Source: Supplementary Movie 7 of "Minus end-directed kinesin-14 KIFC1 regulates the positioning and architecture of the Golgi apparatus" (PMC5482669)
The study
The authors ask what the minus end-directed motor protein kinesin-14 KIFC1, and each of its domains (tail, stalk, motor), does in relation to the Golgi apparatus in cultured human cells.

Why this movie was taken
It is a photobleaching (FRAP) experiment on a live HEK293T cell about 24 h after transfection with an EGFP-tagged piece of KIFC1. In Movie 7 this is the motor domain alone (residues 311-673); in Movie 8 it is KIFC1 without its N-terminal tail (142-673). Green shows the EGFP fusion protein. Cells were also stained with a Golgi tracker, but only green is shown here. A strong 405 nm laser pulse (500 ms) bleached a chosen area at the beginning; the area is not marked in the two frames seen. Confocal, 63x objective, 37°C. The paper states 250 frames, 500 ms apart; this file has 150, so its exact timing is uncertain. No scale bar or clock is visible.

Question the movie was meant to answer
How does the fluorescence of the fusion protein behave after bleaching, in the bleached area and elsewhere in the cell?

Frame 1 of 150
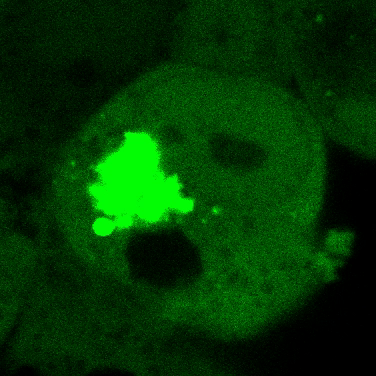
This is a HEK293T cell making an EGFP-tagged, tail-less fragment of KIFC1, either the motor domain alone or stalk plus motor. In full-length kinesin-14, the C-terminal motor hydrolyses ATP to step toward microtubule minus ends, the coiled-coil stalk pairs two motors, and the N-terminal tail holds a second microtubule or other cargo. Without the tail, the fragment may still bind microtubules but should be poor at linking them to a load. In interphase, many minus ends and the Golgi gather near the centrosome.

The cell now holds the fusion protein in two pools. A dense, lobed mass with a rounded body beside it saturates the detector, while a much dimmer pool fills the rest of the cell, along with a few small puncta. The mass could be protein gathered at the Golgi or minus ends, or an overexpression aggregate; without the Golgi channel I cannot tell. It abuts a compartment that excludes the protein, probably a vacuole. The fainter oval gap elsewhere may be a nucleolus, but no nuclear boundary is clear.

Bleaching will test whether these pools exchange: refilling would mean mobile molecules, and loss elsewhere would mean they pass through the bleached area. No bleached zone is evident yet, though saturation could hide partial loss within the mass.

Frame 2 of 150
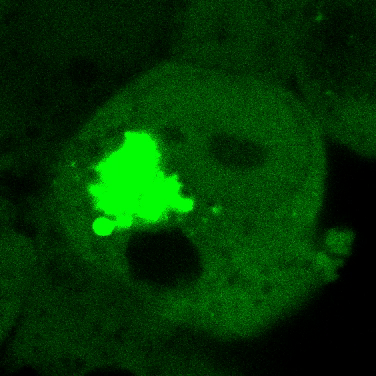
The cell's fusion protein stays in the same two pools over this single frame step, with no bleached zone yet visible. The dense mass and its rounded neighbour keep the same lobes and outline, so the mass is not flowing or breaking up over this short interval. That says nothing yet about its individual molecules: motor fragments could be binding and leaving at equal rates, and the mass would look the same until some were bleached.

The dim pool still fills the cell around the protein-free compartment without a local dip. It is a few percent fainter everywhere, and neighbouring cells fade by a similar few percent, so scanning probably dims EGFP generally; the cell is not losing or moving protein. Most of the puncta near the mass stay almost in place, so none shows a clear motor-driven run. A few fade or vanish, which small drift out of the focal plane or detector noise could explain as well as movement. This pair therefore serves as a baseline, unless the bleach has already happened inside the saturated mass.

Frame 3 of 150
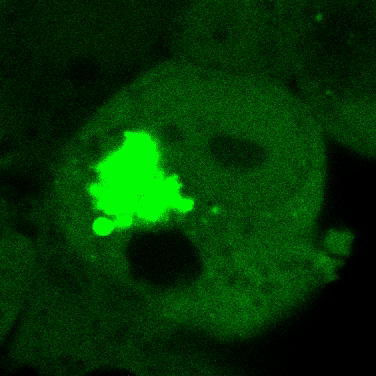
The fusion protein remains in the same steady distribution, and the cell gives no sign yet of a bleach or of redistribution. The dense mass keeps its lobes and its attached rounded body. A few points inside it sit just below saturation, but this is too slight to call bleaching. The brightest punctum beside the mass holds its place, so it is probably tethered or confined, while fainter puncta come and go as focus or noise would allow.

The dim pool looks smooth around the oval gap and more mottled, with small excluded vesicles, toward the lower cell edge. A faint curve separates the two on the far side from the mass. If this is the nuclear edge, the gap is more likely a nucleolus, and the fragment occupies both nucleus and cytoplasm. In other work, KIFC1's nuclear localisation signal lies in the tail missing here, so slow passive entry is one possible explanation.

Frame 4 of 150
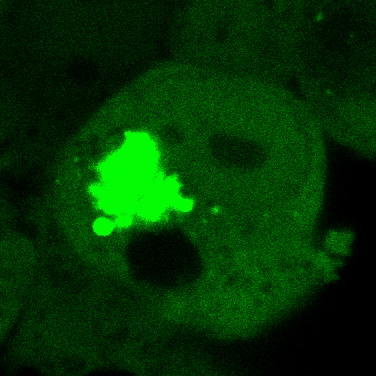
The fusion protein is still in its earlier steady distribution, and the cell shows no clear bleached area. The dense mass and its rounded neighbour keep their outline, although saturation would hide a modest loss inside them.

The strip of cytoplasm along the far cell edge now stands out a little more from the smooth interior around the oval gap. This modestly favours reading the interior as nucleus and the gap as nucleolus. A small loss of nuclear signal could give the same contrast, but the difference is close to frame-to-frame noise, so I would not call it bleaching or export.

The brightest punctum beside the mass again stays put, which strengthens the case that it is tethered or confined. A few faint puncta are clearer near the opposite cell edge, but with no track linking them to earlier positions, they probably came into focus rather than being carried there by motors.

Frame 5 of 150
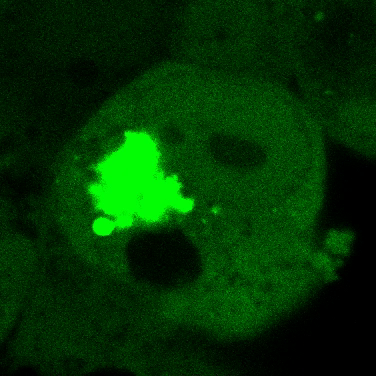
The fusion protein remains in its two pools, and the cell still shows no distinct bleached area or refilling. The dense mass and its rounded neighbour keep their outline. The small patch just below saturation inside the mass is slightly more evident, as is a notch at its lower margin. Since the first frame the dim pool has lost about a tenth of its signal and the neighbouring cells nearly as much, while the saturated area has shrunk about 6%. General dimming of EGFP by scanning therefore probably brings the thinnest parts of the mass below saturation first, without any release of motor fragments.

The brightest punctum stays beside the mass, and a fainter one near it is sharper at almost the same site, so both look confined. Farther toward the cell edge, one faint punctum is lost and another appears nearby. This could be a single particle that moved, by diffusion or along a microtubule, but two particles crossing the focal plane would look the same.

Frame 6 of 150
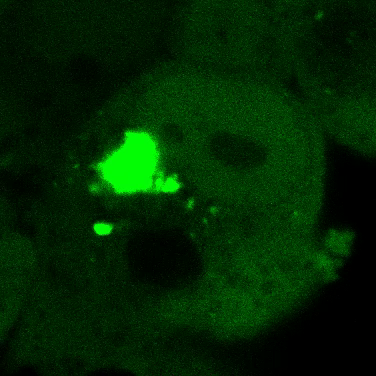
The bleach pulse has now destroyed EGFP fluorescence in the lower half of the dense mass, so frames 1 to 5 were the pre-bleach baseline. The cut is nearly straight: the upper mass stays saturated, and the rounded body keeps only its lower cap. The motor fragments themselves should remain in place, but dark. Because the new edge is sharp, molecules in the mass have not mixed appreciably across it, suggesting that they are tightly bound or packed, though saturation could hide some exchange.

The dim pool behaves differently. Allowing for the 10% drop in neighbouring cells, cytoplasm beside the bleached mass falls to about half its earlier level, and cytoplasm above the cut to about two thirds. The thin strip at the opposite cell edge drops about 16%, but the smooth region around the oval gap only about 3%. This fits soluble fragments diffusing through the beam during the pulse, although spread laser light could contribute. The spared region now stands out with a sharp outline, as expected if it is the nucleus, its envelope shielding nuclear fragments from cytoplasmic loss.

The small spots at the former side lobes are probably incompletely bleached remnants, not newly moved particles. Refilling cannot be judged from one frame.

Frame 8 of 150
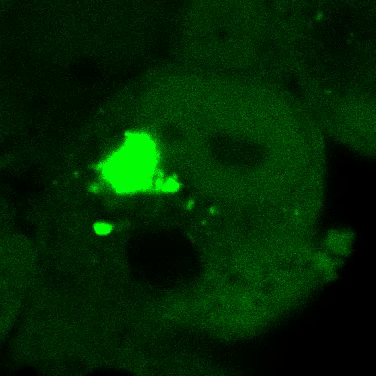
The bleached zone has begun to refill faintly, while the dense mass itself does not visibly mix. The haze below the cut is about 13% brighter than just after the pulse, and the cytoplasm between the mass and the nearby cell edge is also slightly brighter. The thin cytoplasm at the opposite edge loses about 5%, more than neighbouring cells do. Unbleached soluble fragments are therefore probably diffusing in from the far side while bleached ones spread out.

This is only a trickle beside the signal the mass lost. The cut edge stays sharp and the rounded body's surviving cap keeps its shape, so motor fragments in the mass probably remain bound or packed, rather than mixing freely. The region around the oval gap changes little more than the neighbours, in keeping with a separate nuclear pool.

One small punctum on the outer flank of the mass shifts steadily along it. This could be slow transport or diffusion; the other clear puncta mostly hold their places.

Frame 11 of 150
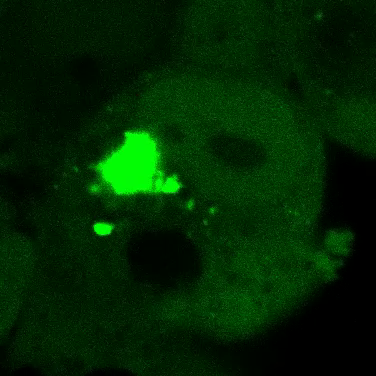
The cell's soluble fragments keep redistributing. The haze over the bleached half is now about a fifth brighter than just after the pulse, and the cytoplasm beside it has risen too, while the thin cytoplasm at the opposite edge continues to fall. Gain on one side with loss on the other, when neighbouring cells hardly change, points to diffusion through the cytoplasm and not to a change in illumination.

The dense pool does not take part to any large extent. Its cut edge remains nearly straight and the surviving cap keeps its size, as expected if most motor fragments there are held by slow-release binding or packed into an aggregate. The haze is slightly brighter than the cytoplasm beside it, so a small exchanging fraction within the bleached mass is possible, as is blur from the bright half.

A faint punctum between the mass and the nearby cell edge shifts in small successive steps past the mass instead of into it. This could be slow transport or diffusion, but offers no evidence of delivery to the mass. The brighter puncta beyond the mass's bleached side stay confined.

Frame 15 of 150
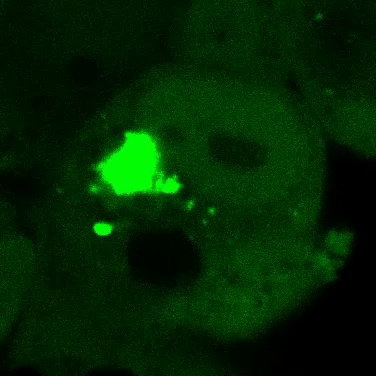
Soluble motor fragments are still evening out, but more slowly. The haze over the bleached half is now roughly 30% above its level just after the pulse, and the opposite strip of cytoplasm has lost nearly 15%. The cytoplasm around the mass remains darker than the far side, so the cytoplasmic gradient has shrunk without vanishing. The nucleus keeps its level relative to neighbouring cells, so its fragments are not visibly supplying the cytoplasm.

The dense pool still does not replace most of its bleached molecules. The cut edge is as straight as before, the surviving cap is unchanged, and no bright front advances from the unbleached half. This favours tightly held or packed motor fragments over fast-exchanging ones, although saturation above the cut still hides any matching loss there.

The faint punctum on the outer flank of the mass lingers near one place, shifts slightly away, then is lost, probably by leaving focus. This weakens the idea of steady transport along the mass and fits confined or random motion better. The brighter puncta beyond the cut barely move, so they still appear tethered.

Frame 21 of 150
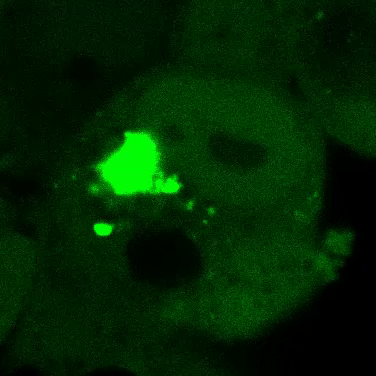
The refilling of the bleached zone by soluble fragments has nearly levelled off. The haze over the bleached half no longer brightens appreciably, while the cytoplasm beside it gains a little more, to just under 60% of its pre-bleach level once shared fading is allowed for. The mobile fragments are therefore settling at a lower cytoplasmic level because many were bleached. The dense pool still holds its bleached and unbleached motor fragments apart: the cut edge and the rounded body's cap are unchanged, as slow exchange or an immobile packed mass would produce.

In the thin cytoplasm near the far cell edge, a faint patch of fusion protein repeatedly changes between a single spot, a diffuse cluster and a partly ring-like group, and by the end small puncta lie closer to the edge. The fragment may coat small vesicles that jostle and cross the focal plane, but clustered protein particles would look similar. No continuous track shows a motor-driven run.

The three puncta beyond the cut barely move, so local confinement there contrasts with this restless peripheral group.

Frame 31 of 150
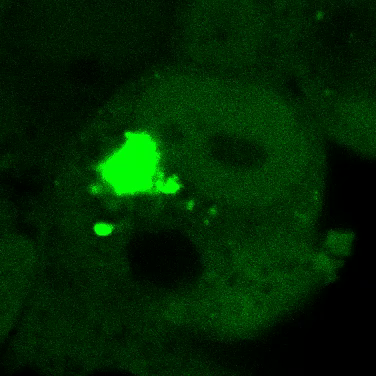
The cell's cytoplasmic pool is close to a new steady state. The haze over the bleached half and the cytoplasm beside it rise only slightly, and the thin cytoplasm at the far edge has almost stopped falling. The nucleus keeps its signal beside this depleted cytoplasm, so fragments cross the nuclear envelope far more slowly than they spread through the cytoplasm. The dense pool remains unmixed: its cut edge and the rounded body's cap hold their places, so bound or packed motor fragments remain the best explanation.

Of the three puncta beyond the cut, the outer two move together very slightly away from the mass while the inner one barely shifts. Their shared step suggests that they sit on the same slowly moving structure or cytoplasm, rather than walking separately along microtubules. Near the far cell edge, small puncta line up along the margin beside the patch by the end, though no track shows how they arrived. In the lower cytoplasm, small vesicles that exclude the fusion protein change position between frames. The cytoplasm is therefore active, so a general halt in cell movement cannot explain the mass's failure to refill.

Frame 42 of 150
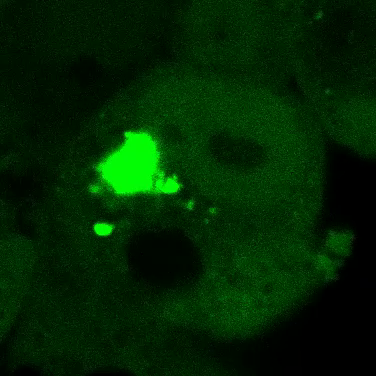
The dense pool still does not exchange visibly: the cut edge is straight, the rounded body's cap keeps its size, and the haze in the bleached zone holds its raised but weak level. The mobile fragments have thus filled in what they can, and continued failure of the mass itself to recover fits motor fragments that release very slowly or are locked in an aggregate.

The dim pool has hardly changed in this interval. The nucleus and lower cytoplasm each lose less than one percent and the neighbouring cells hold steady, so neither nuclear export nor further drainage into the bleached area can be claimed. Only the thin cytoplasm at the far edge slips a little more.

The outer two puncta beyond the cut have not continued their earlier shared shift, which favours local confinement over sustained transport. Near the far cell edge, the restless patch spreads and nearly disappears, by dispersing or leaving focus, while small protein-free vesicles keep shifting in the lower cytoplasm.

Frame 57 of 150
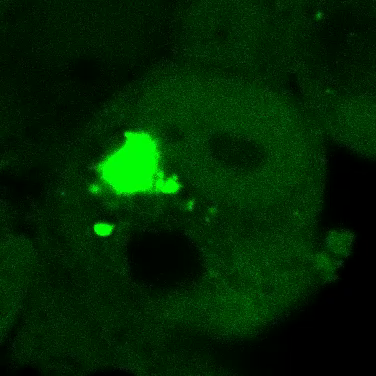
The dense pool still does not refill visibly: the cut edge and the rounded body's cap keep their shape. The haze over the bleached half stays on its plateau, so the soluble fragments that could reach it have already done so. The lower cytoplasm far from the cut still loses a little signal, about 2% while neighbouring cells hold steady, as slow late mixing with the depleted cytoplasm would produce.

On the outer flank of the mass, two faint puncta are present. One stays near the cell edge for most of the second half of the interval, shifting only slightly. The other appears briefly nearer the mass and fades while the first is already visible. They are therefore probably separate particles, each briefly in focus, and not one particle carried outward along a microtubule.

Near the far cell edge, the restless patch is again a compact spot, so its earlier near-disappearance was probably movement out of focus or temporary loosening, not permanent dispersal. Beyond the cut, the outermost punctum and its companion dim without leaving their sites, and the inner one stays put.

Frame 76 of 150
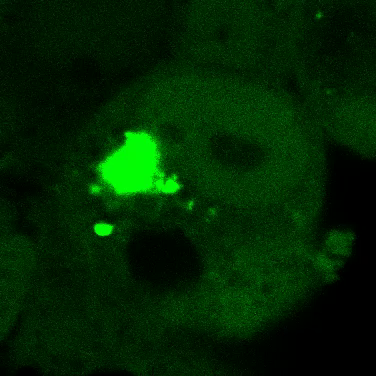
The dense pool still shows no visible exchange: the cut edge and the rounded body's cap are unchanged, and the haze between them stays on its plateau, so the motor fragments there still behave as tightly held or packed.

The smooth region around the oval gap keeps its clear lead over the cytoplasm depleted by the pulse. It is almost certainly the nucleus: its envelope holds a large, undiminished pool of fragment beside cytoplasm that lost a third or more of its signal. A motor-domain fusion of roughly 67 kDa lies just above the 40-60 kDa often cited for easy passive passage through nuclear pores [PMC9437005], which would allow entry over hours but little exchange here. A nuclear pool also favours the motor domain alone, since a paired stalk-motor fragment should enter even less easily, though entry during mitosis could explain either.

The punctum on the outer flank jitters near the cell edge, then fades without an onward track, so it shows confinement instead of transport. The patch near the far cell edge loosens again, while the puncta beyond the cut stay confined.

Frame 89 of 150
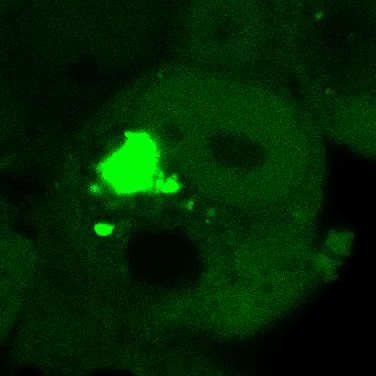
The dense pool still gives no sign of replacing its bleached motor fragments. The cut edge, the rounded body's cap and the haze between them are unchanged within flicker, so slow release or locking in an aggregate remains the best explanation. The dim pool also holds steady, with the nucleus still set off from the depleted cytoplasm.

The visible change is among small particles in the thin cytoplasm between the mass and the near cell edge. One brightens close to the margin, shifts a short way and is lost. Later another lies along the cell margin above the mass and slips slightly along that margin over the last few frames, while others flicker. They are probably vesicles or small protein clusters that diffuse or are carried briefly under the membrane while in focus. No track leads from the mass to them or back, so they do not show fragments being shed or delivered.

Beyond the cut, the outermost punctum spreads into a dimmer smear and its faint companion is now more distinct, as a small shift or focus change would allow, while all of them stay confined.

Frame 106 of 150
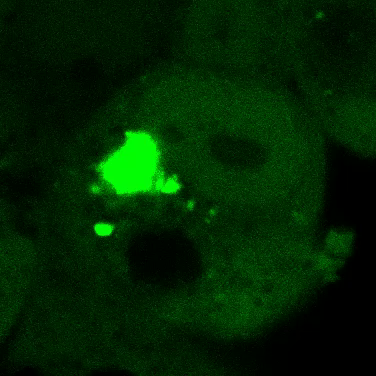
The dense pool still shows no exchange across the cut. The bleached half stays far dimmer than before the pulse, and the rounded body's cap remains an isolated remnant instead of fading as its neighbourhood fills, so the motor fragments in both structures still behave as tightly held or packed.

Beyond the cut, the outermost punctum alternates between a compact spot and a looser smear while its faint companion brightens and fades. Because both stay near the same site, they probably belong to a small structure that wobbles or turns through the focal plane, not to particles travelling along microtubules.

The punctum near the cell margin above the mass fades and is lost without an onward track, so its stay there was brief. Another appears farther along the same margin near the end, too long after to be linked to it. In the lower cytoplasm, a few faint puncta stand out among the protein-free vesicles by the end, probably having drifted into focus. None of these changes shows delivery to the mass or release from it.

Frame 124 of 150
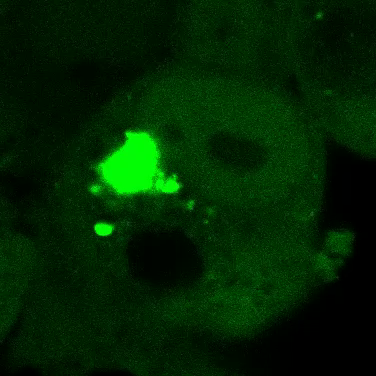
The dense pool still does not exchange visibly. The cut edge, the rounded body's cap and the haze between them stay within flicker, so the motor fragments there still behave as tightly held or packed.

Beyond the cut, the outermost punctum fades into a diffuse smear while its companion stays compact, and both end very slightly nearer the mass; the inner punctum barely shifts. This small inward drift, opposite to their early outward step, supports confined wobble over directed transport. The nucleus keeps its signal and its clear rim against the cytoplasm, and the protein-free compartment keeps its width.

Near the far cell edge, faint signal appears closer to the margin, through either movement or a different particle entering focus. Along the cell margin above the mass, a punctum stays visible in most frames. It shifts back and forth and ends a little farther along the margin and deeper in the cytoplasm, as a vesicle or cluster loosely held near the membrane might. It is not linked to the mass by any track.

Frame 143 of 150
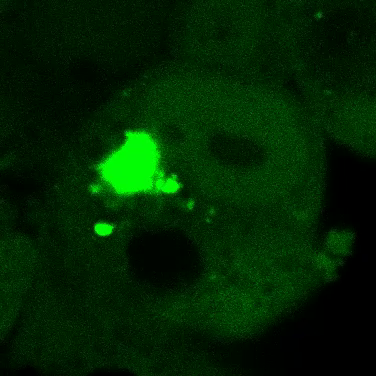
The dense pool still has not visibly replaced its bleached motor fragments after nearly the whole post-bleach record. The cut edge and the rounded body's cap are unchanged, and the haze between them has stayed level while the soluble pool around it is near steady state. If frames really are 500 ms apart, this covers only about 70 s, so very slow binding turnover and a permanently locked aggregate remain equally possible.

Beyond the cut, the outermost punctum becomes slightly more compact at the same site, so its fading was probably wobble or focus, not dispersal. Its companion shifts slightly, while the inner punctum stays put.

Faint signal along the cell margin above the mass fades and reappears at positions that shift back and forth over a short stretch. One particle diffusing locally or several crossing focus would explain this better than a directed run. The far-edge patch is diffuse again and lies slightly farther from the margin. The nucleus, cytoplasm and neighbouring cells fade by about 1% in this interval, so scanning explains this loss without movement of fragments.

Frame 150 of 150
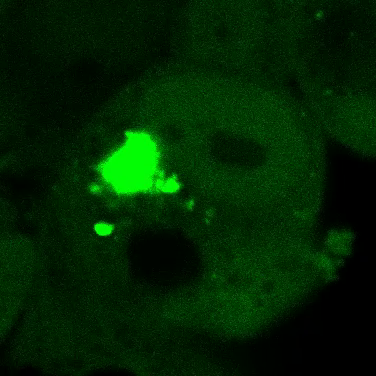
The dense pool ends the recording without visibly replacing its bleached motor fragments: the cut edge and the rounded body's cap match those soon after the pulse. Most fragments there therefore did not exchange detectably, whether through very slow release or locking in an aggregate. The haze over the bleached half ends on the plateau it reached early, about a third brighter than just after the pulse but far below the original mass. Saturation leaves matching loss from the unbleached half untested, and without the Golgi channel this cannot be assigned to Golgi binding.

The dim pool shows what mobile fragment can do in the same cell. The cytoplasm beside the bleached mass ends at about 60% of its pre-bleach level, up from just under half, while the opposite edge has fallen to about 70%, so soluble fragments did mix through the cytoplasm. The nucleus, near 95%, barely shared its pool.

Beyond the cut, the outermost punctum loosens into a smear again beside its companion, as a confined, wobbling structure would. The particle along the cell margin above the mass shifts slightly back and forth, then fades without an onward track. Small protein-free vesicles still rearrange in the lower cytoplasm, so the mass stays static inside a moving cytoplasm.

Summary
This HEK293T cell holds its tail-less EGFP-KIFC1 fragment in three places: a dense, lobed mass with a rounded body beside it, a dim cytoplasmic pool, and a dim nuclear pool. Frames 1 to 5 are the pre-bleach baseline, with slight dimming shared by neighbouring cells. By frame 6 (about 2.5 s at the stated 500 ms spacing, which is unconfirmed), the pulse has destroyed the EGFP signal in the lower half of the mass and most of the upper part of the rounded body. Cytoplasm beside the mass also fell to about half, probably because soluble fragments diffused through the beam, though stray laser light could contribute. The nucleus lost only about 3% more than neighbouring cells.

Over the next 15 to 25 frames, soluble fragments redistributed: the bleached zone and nearby cytoplasm brightened while cytoplasm at the opposite edge dimmed, each with a half-time of about 5 frames (2.6 s if the spacing is right). The mass did not follow. From frame 6 to 150 (about 72 s), its cut edge and the rounded body's cap stayed essentially unchanged, while puncta wobbled and protein-free vesicles rearranged around them.

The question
The movie answers the question partly. In the bleached area, fluorescence falls sharply between frames 5 and 6, rises faintly until about frame 20, then stays level. This recovers only about 6% of the displayed loss, and a smaller share of the true loss because the mass was saturated. It parallels the refilling of nearby cytoplasm, so most of it is probably soluble fragment; a small exchanging fraction in the mass, or blur from the bright half, could add to it. Elsewhere, cytoplasm beside the mass goes from 46% of its pre-bleach level to 60%, and the opposite edge from 84% to 69%, after allowing for fading in neighbouring cells. The nucleus stays near 95%. The unbleached half stays saturated, so matching loss there could be hidden. The recording cannot separate very slow turnover from a locked aggregate or show whether the mass lies at the Golgi. File order and the bright nucleus favour the motor domain alone: in the companion movies it fills nuclei, whereas the stalk-motor fragment is absent from most.

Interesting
First, the rounded body looks like a droplet, yet its surviving cap never spreads back through it (frames 6 to 150). Liquid condensates that are half-bleached typically mix internally [PMC9758202]; this one does not visibly, suggesting a gel or solid, or a membrane-bound cluster. I am fairly confident about the lack of mixing, but not the cause. Unsaturated half-bleaching, electron microscopy and lower expression would test it.

Second, the pulse outlines the nucleus as a separate reservoir: its fragments hardly drain while the cytoplasm around it loses and redistributes its own. The tail that carries KIFC1's nuclear localisation signal [PMC6534603] is missing, so the fragment probably entered slowly through pores or was trapped at mitosis. Confidence in slow exchange is high, in the route low. Bleaching the nucleus alone and following it for many minutes would test it.

Third, a large compartment excludes the fragment and abuts the mass throughout. It could be a swollen endosome, lysosome or vacuole, perhaps reflecting overexpression stress, or just a chance neighbour. Confidence in any link is low. Lysosomal and membrane dyes, with EGFP-only controls, would test it.

